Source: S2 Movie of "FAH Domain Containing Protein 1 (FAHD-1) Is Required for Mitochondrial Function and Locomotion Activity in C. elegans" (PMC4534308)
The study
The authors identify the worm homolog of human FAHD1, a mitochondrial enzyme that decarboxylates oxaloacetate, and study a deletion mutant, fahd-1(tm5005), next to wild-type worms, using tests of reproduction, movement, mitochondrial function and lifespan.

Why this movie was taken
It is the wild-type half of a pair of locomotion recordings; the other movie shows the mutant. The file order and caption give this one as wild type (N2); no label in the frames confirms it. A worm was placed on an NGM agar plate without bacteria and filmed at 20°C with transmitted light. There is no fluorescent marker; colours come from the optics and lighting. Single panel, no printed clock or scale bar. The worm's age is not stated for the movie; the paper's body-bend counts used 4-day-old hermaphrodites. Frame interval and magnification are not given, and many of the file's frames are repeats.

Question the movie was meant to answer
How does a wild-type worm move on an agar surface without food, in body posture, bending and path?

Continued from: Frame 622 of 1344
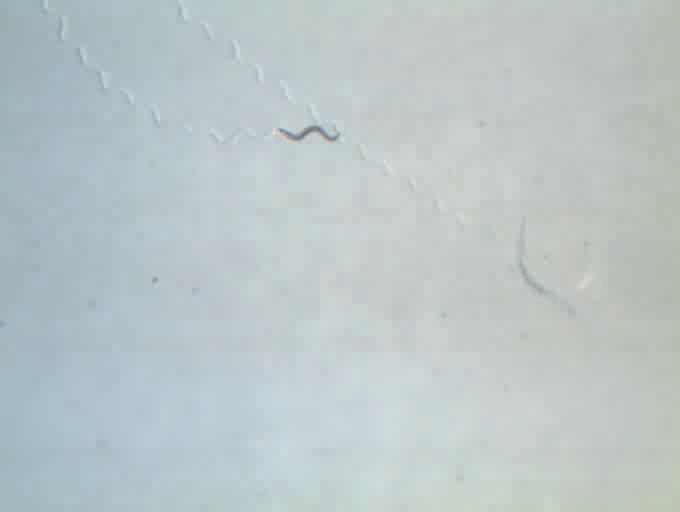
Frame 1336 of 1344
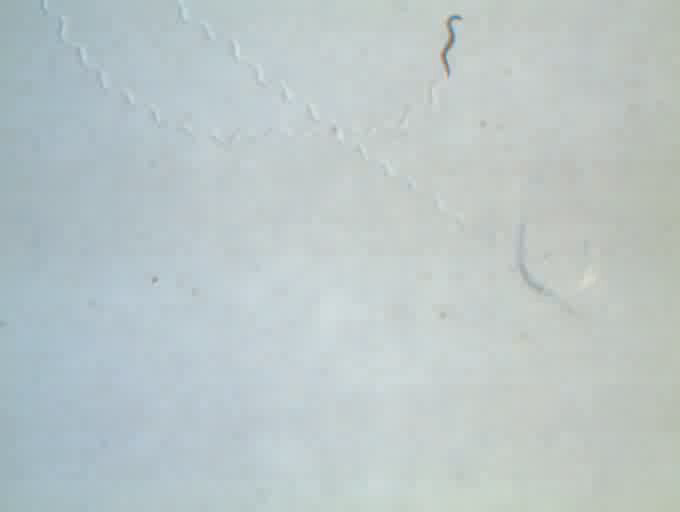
The worm crawls straight across the second track, then steers through a broad arc toward its favoured side, in one unbroken forward run. Its nose clears the old groove by about frame 650 and its tail by about 830, with no pause, recoil or reversal. The course hardly bends during the crossing, so the groove neither repelled nor captured the worm, and the guidance idea now looks wrong.

The arc begins only around frame 800, once the nose is well beyond the track. Over about three and a half cycles the favoured-side head swings are mostly 100 to 115° and the opposite ones about 75 to 85°. Each half cycle thus adds roughly 10 to 15° of turn, and by about frame 1210 the worm heads about 80° away from its crossing course, well over 90° from its first. The earlier crossing cycles had nearly balanced swings. The bias in head and neck bending is therefore switched on for a few cycles, not constant, and no omega turn is needed. In other work, stretch-sensing SMDD head neurons keep such steering balanced, and killing them makes worms circle ventrally (PMC6010301).

Six more favoured-side hooks bring the advance to two and a half to three body lengths. Wavelength holds, while crawling slows by roughly 15% and cycles lengthen somewhat in the arc. The last turn straightens out, and the head ends hooked away from the favoured side. Without a known gradient or clock, the cause of the bias and the bending rate remain open.

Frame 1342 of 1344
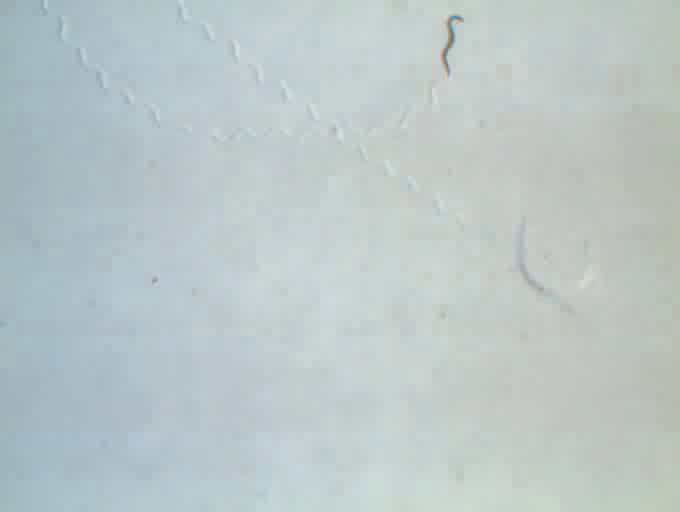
The worm is still crawling as the movie ends, though this interval is too short to show much. The head curls slightly further away from the favoured side, and the body creeps forward by only one or two percent of its length, about what its usual pace would give in so few frames. This is not a behavioural pause. The body keeps a firm, alternating posture, so body-wall muscle and cuticle are probably still holding a wave caught mid-cycle, with no sign of slackening.

The movie thus closes on a wild-type worm without food that alternates its head bends, passes them back with little slip throughout, never reverses, and turns along a broad arc. That gives a qualitative reference for the fahd-1 mutant. Bending rate, and any effect of the enzyme on muscle energy supply, cannot be judged from this recording alone.

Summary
A crawling *C. elegans* bends by contracting body-wall muscle on one side while the opposite side lengthens. In other work, head circuits start each bend, and B-type motor neurons with stretch feedback pass it backward (PMC8560089); these cells are not visible here. Through the whole movie the worm's head alternated without a break, with eleven favoured-side hooks (about five cycles by frame 622, six more hooks by 1336). Each bend stayed nearly fixed on the agar while the body slid through it. The body moved forward at roughly 90% of the wave's backward speed, so slip was low, and no pause or reversal occurred. The course leaned toward the favoured side early and again after the deep hook at 283–307, then ran nearly straight. The nose reached an older track at 544 and crossed it from 622, and the tail cleared it by about 830. From about 800 to 1210 the worm curved about 80° toward its favoured side, ending well over 90° from its first heading. It travelled about five body lengths in all and was still crawling at 1342.

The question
The movie answers partly. It clearly shows posture and bending style: the wild-type worm holds about one and a half wavelengths of firm alternating bends, each about 0.64 of a body length, and crawls forward with each segment following the head's path (frames 1, 187, 373, 544). It also shows the path: one continuous forward run, straight in the middle and ending in a broad arc, without a loop, sharp corner or reversal (1342). Speed and bends per minute cannot be measured without a time scale. In the paired mutant recording the worm circles within a small patch and ends close to where it began, but one worm of unstated age per strain cannot show an effect of fahd-1 or the variation among animals.

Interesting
First, the worm turns toward one side in episodes. The turn is certain. In the final arc favoured-side head swings were mostly 100–115° against 75–85° on the other side, whereas the swings were nearly balanced during the straight stretch. A bias in head bending that comes and goes is therefore well supported; its cause is not. It could be an internal dorsoventral imbalance, as in worms lacking the stretch-sensing SMDD neurons, which circle ventrally (PMC6010301), or steering along an unseen gradient. Tracking many worms with the vulval side scored, and rotating the plate, would separate these.

Second, the worm crosses an older groove without recoil, pause or capture, and its course hardly changes there. I am sure of the crossing, but not that the groove was unsensed. Fresh, aged and artificial grooves, crossed at different angles by wild-type and touch-defective worms, would test mechanical or chemical cues.

Third, favoured-side hooks recur every 114–132 file frames up to about 880, then every 129–144 during the arc, when crawling slows by roughly 15%. This suggests a steady rhythm that eases as the worm turns, and a long forward run, perhaps dispersal rather than local search. Confidence is low because file frames are not a clock and time since food is unknown; timestamped recordings after food removal would test it.

